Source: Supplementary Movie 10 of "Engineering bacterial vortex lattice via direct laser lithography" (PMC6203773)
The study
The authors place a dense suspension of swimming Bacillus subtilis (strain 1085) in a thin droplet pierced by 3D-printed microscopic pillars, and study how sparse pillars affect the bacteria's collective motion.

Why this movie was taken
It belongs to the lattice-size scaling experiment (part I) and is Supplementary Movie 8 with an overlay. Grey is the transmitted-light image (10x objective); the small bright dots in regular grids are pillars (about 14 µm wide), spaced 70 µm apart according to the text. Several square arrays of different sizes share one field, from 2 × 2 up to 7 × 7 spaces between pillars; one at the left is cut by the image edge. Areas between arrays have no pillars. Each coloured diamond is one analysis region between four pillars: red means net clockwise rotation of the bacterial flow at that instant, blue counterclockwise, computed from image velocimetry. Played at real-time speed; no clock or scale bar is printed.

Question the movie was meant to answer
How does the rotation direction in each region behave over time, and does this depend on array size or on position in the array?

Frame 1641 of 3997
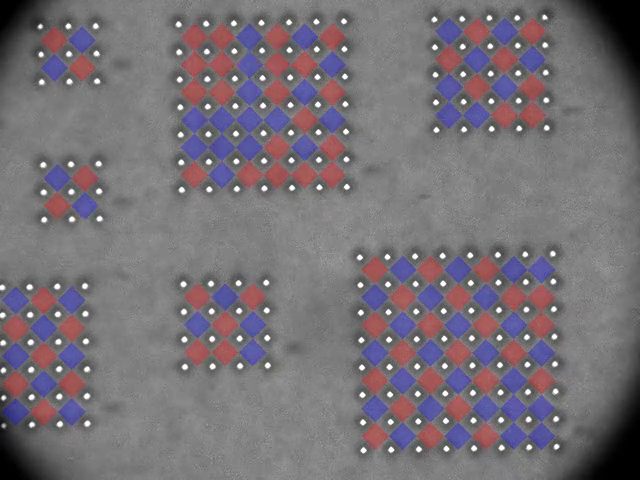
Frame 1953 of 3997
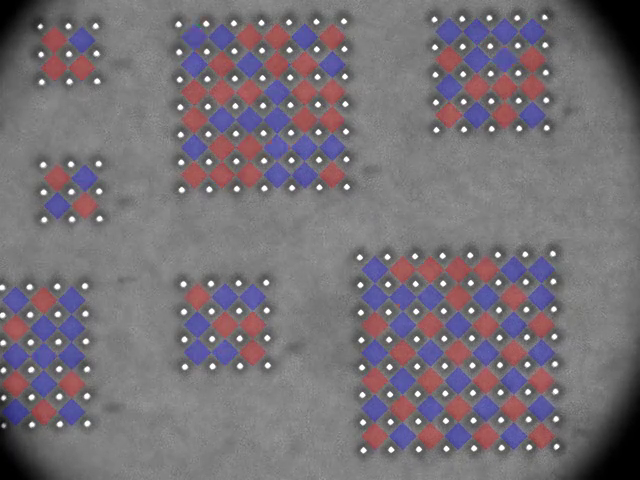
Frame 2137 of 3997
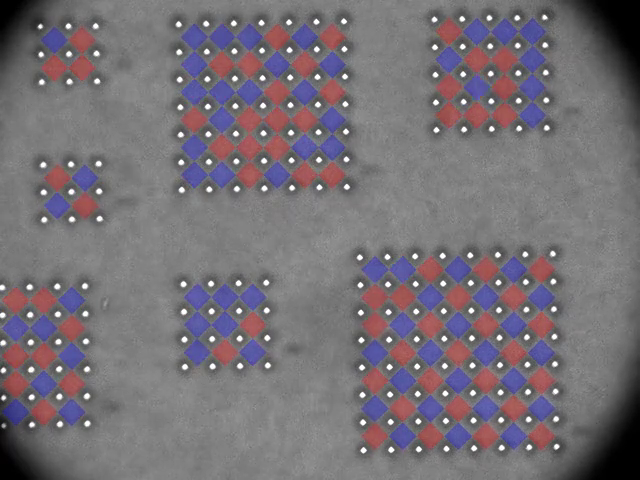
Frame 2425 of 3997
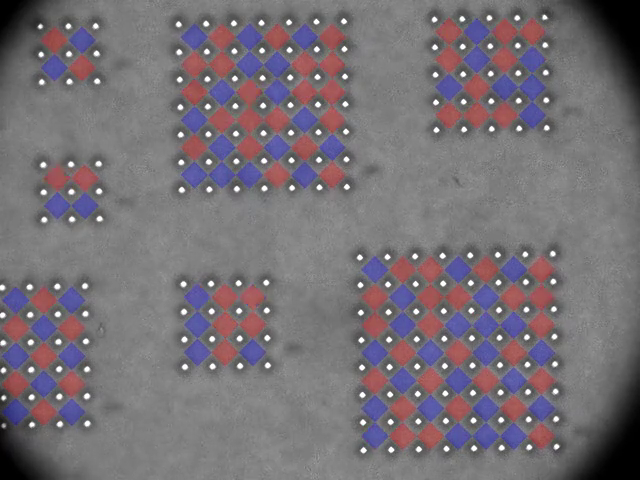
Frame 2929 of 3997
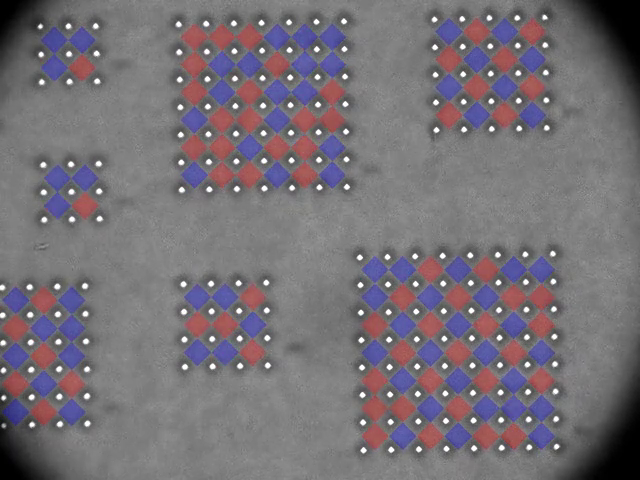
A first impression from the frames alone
The 4 × 4's loss of checkerboard passes through a row-striped state that a checkerboard score reads as disorder. Seen: at frame 2168 the 4 × 4's second and fourth rows turn entirely clockwise, and the row between them turns counterclockwise in 3 of 4 regions (11 of 12 fit alternating same-sense rows). The notes called this episode a fall to chance level. By 2282 the earlier checkerboard has largely returned. Known: a perfect stripe matches either checkerboard in exactly half its regions, so a match count cannot distinguish it from noise. Inference: neighbours in a row co-rotate and adjacent rows counter-rotate, so the bacteria may briefly form opposed streams between pillar rows, a competing flow mode of the lattice. If so, some 'melting' is switching between ordered modes.

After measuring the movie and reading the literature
Brief stripes in 4 × 4: chance arrangement
In one sampled map, three rows of bacterial whirlpools in the 4 × 4 pillar array do turn in alternating stripes, but stripes are no more common or longer-lasting than independently flipping whirlpools would give in any of nine arrays tested, so there is no evidence for a second ordered state.

What cannot be tested comes first: the bacterial flow during the striped moment. The uncoloured recording stops at frame 298, and flow estimated across seven-frame gaps is at chance. What follows concerns rotation signs, plus flow in the first ten seconds.

Bacteria between regularly spaced pillars tend to form whirlpools that alternate in direction like a checkerboard. The first reader saw stripes as the 4 × 4 lost that order and proposed a second ordered state. The stripes are there: at frame 2171, 11 of 12 regions in the lower three rows fit. But that is 1 of 22 sampled maps of the episode. Maps 0.23 s either side score 0.50 instead of 0.83, with a second peak of 0.67 at 2199, and the top row never joins.

Is this more than accident? I kept each region's own history and shifted the regions against each other in time. Stripe maps in the 4 × 4 number 14 of 569 for rows and 4 of 569 for columns, both inside chance. Across nine arrays in two movies, 0 of 18 row and column tests exceed chance in frequency, strength or duration. Rearranging the episode's own deviations yields a match as good in a third of trials. Of the five maps in the movie with such a match, only the reader's occurs when checkerboard order is low. The same method does detect the checkerboard.

Some measurements lean towards the reader. Rows outnumber columns, and one stripe sense outnumbers the other, without significance. In the raw record the 4 × 4's stripe-like frames are not weak, so colour noise is not a full explanation, and the 3 × 3 shows stronger row streams in its stripe frames; the 4 × 4 does not. In all five raw arrays, whirlpools weaken as more neighbours co-rotate.

A model with only neighbour coupling gives the observed stripe levels in the four arrays tried, though it understates checkerboard power. The paper reports that perimeter whirlpools of small arrays fluctuate, and plots this recording's 4 × 4 with incomplete, variable order. That outside turbulence caused these particular flips is inference.

The reader's arithmetic is right: a stripe scores zero on a checkerboard measure, and nearly so on the paper's own. The step from there to a second ordered state is not supported. An accidental arrangement is the best account (about 0.9). A stripe state filling less than about 3% of the time would escape the test, and there is only one 4 × 4 array.

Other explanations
1. Stripe as a competing ordered flow state (first reader). Evidence for: 11 of 12 match; rows exceed columns and one sign dominates (both non-significant) [39]; stripe-like frames of the 4 × 4 in the raw record have vortices no weaker than average (0.184 against 0.160 px/frame) [28]; in the raw 3 × 3, row streams are stronger in stripe frames (0.153 against 0.081) [28]. Evidence against: 0 of 18 tests above null [39]; only 1 of 119 low-order maps reaches the described match [39]; raw 4 × 4 row streams are not stronger in stripe frames (0.065 against 0.079) [28]. About 0.05; a state filling under about 3% of the time is not excluded.

2. Colour flicker from near-zero vortices. For: flow estimate agrees with overlay in 87–94% of regions but 99.7–100% of the stronger half, so mistakes sit in weak vortices [21]; row 3 turns almost all clockwise at 2164 and reverts at 2171 [13]. Against: stripe-like frames in the raw 4 × 4 are not weak [28]. As the main cause about 0.03; as a contributor to single flips plausible, untestable in this episode [29].

3. A stream from outside organising the rows nearest the 7 × 7. For: those are the rows affected. Against: nothing measured; not tested, because flow in the episode cannot be recovered [29]. About 0.02.

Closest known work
PMC6203773 (opened): the source and the nearest paper. Same arrays, fluctuating perimeter vortices, nearest-neighbour energy on a square lattice. Differs: no test for stripes. What is left as new is only a negative check that stripes are not in excess.
PMC11929451 (opened by passages [36]): confined bacterial turbulence in single round wells, with reversals and four-vortex pulsation from interacting flow modes. Same: competing flow modes and reversals. Differs: no lattice, no stripes.
PMC8463610 (abstract opening only [25]): melting of active vortex crystals in simulations; no pillars in the abstract.
PMC4869837 (Wioland 2016): could not be opened [37]. Reinken 2020 on obstacle arrays: seen as a reference [36], not found by search [34], not read. Either may bear on this.

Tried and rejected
Sliding 3 × 4 windows in five arrays: none exceeds the row or column null in number of maps [17]. Longest runs at 0.2, 0.3, 0.5 in the 4 × 4: row p = 0.86–0.95 [22]. Row-column and sign asymmetry in the 4 × 4: p = 0.38, 0.31, 0.17 [39]. Raw-flow spectrum, 298 frames: 4 × 4 row 1.16 (null 0.84–1.59); 0 of 5 arrays above null for rows or columns [28]. The link between stripe amplitude and row streams (r = 0.58–0.83 in five arrays) goes the reader's way but is partly built in, since both use the same sampling points [28].
Corrected error: in my first pass the 5 × 5 of Movie 9 exceeded its column null by one map and the two uncoloured maps per movie were scored as uniform; after removing them 0 of 18 exceed [16,39]. In Movie 4, all 4 arrays share about 0.6% uniform maps (3 of 500) with 0.6% ambiguous cells [30], probably uncoloured maps too; not rechecked. Flow from the overlay movie: discarded at 51% [29].

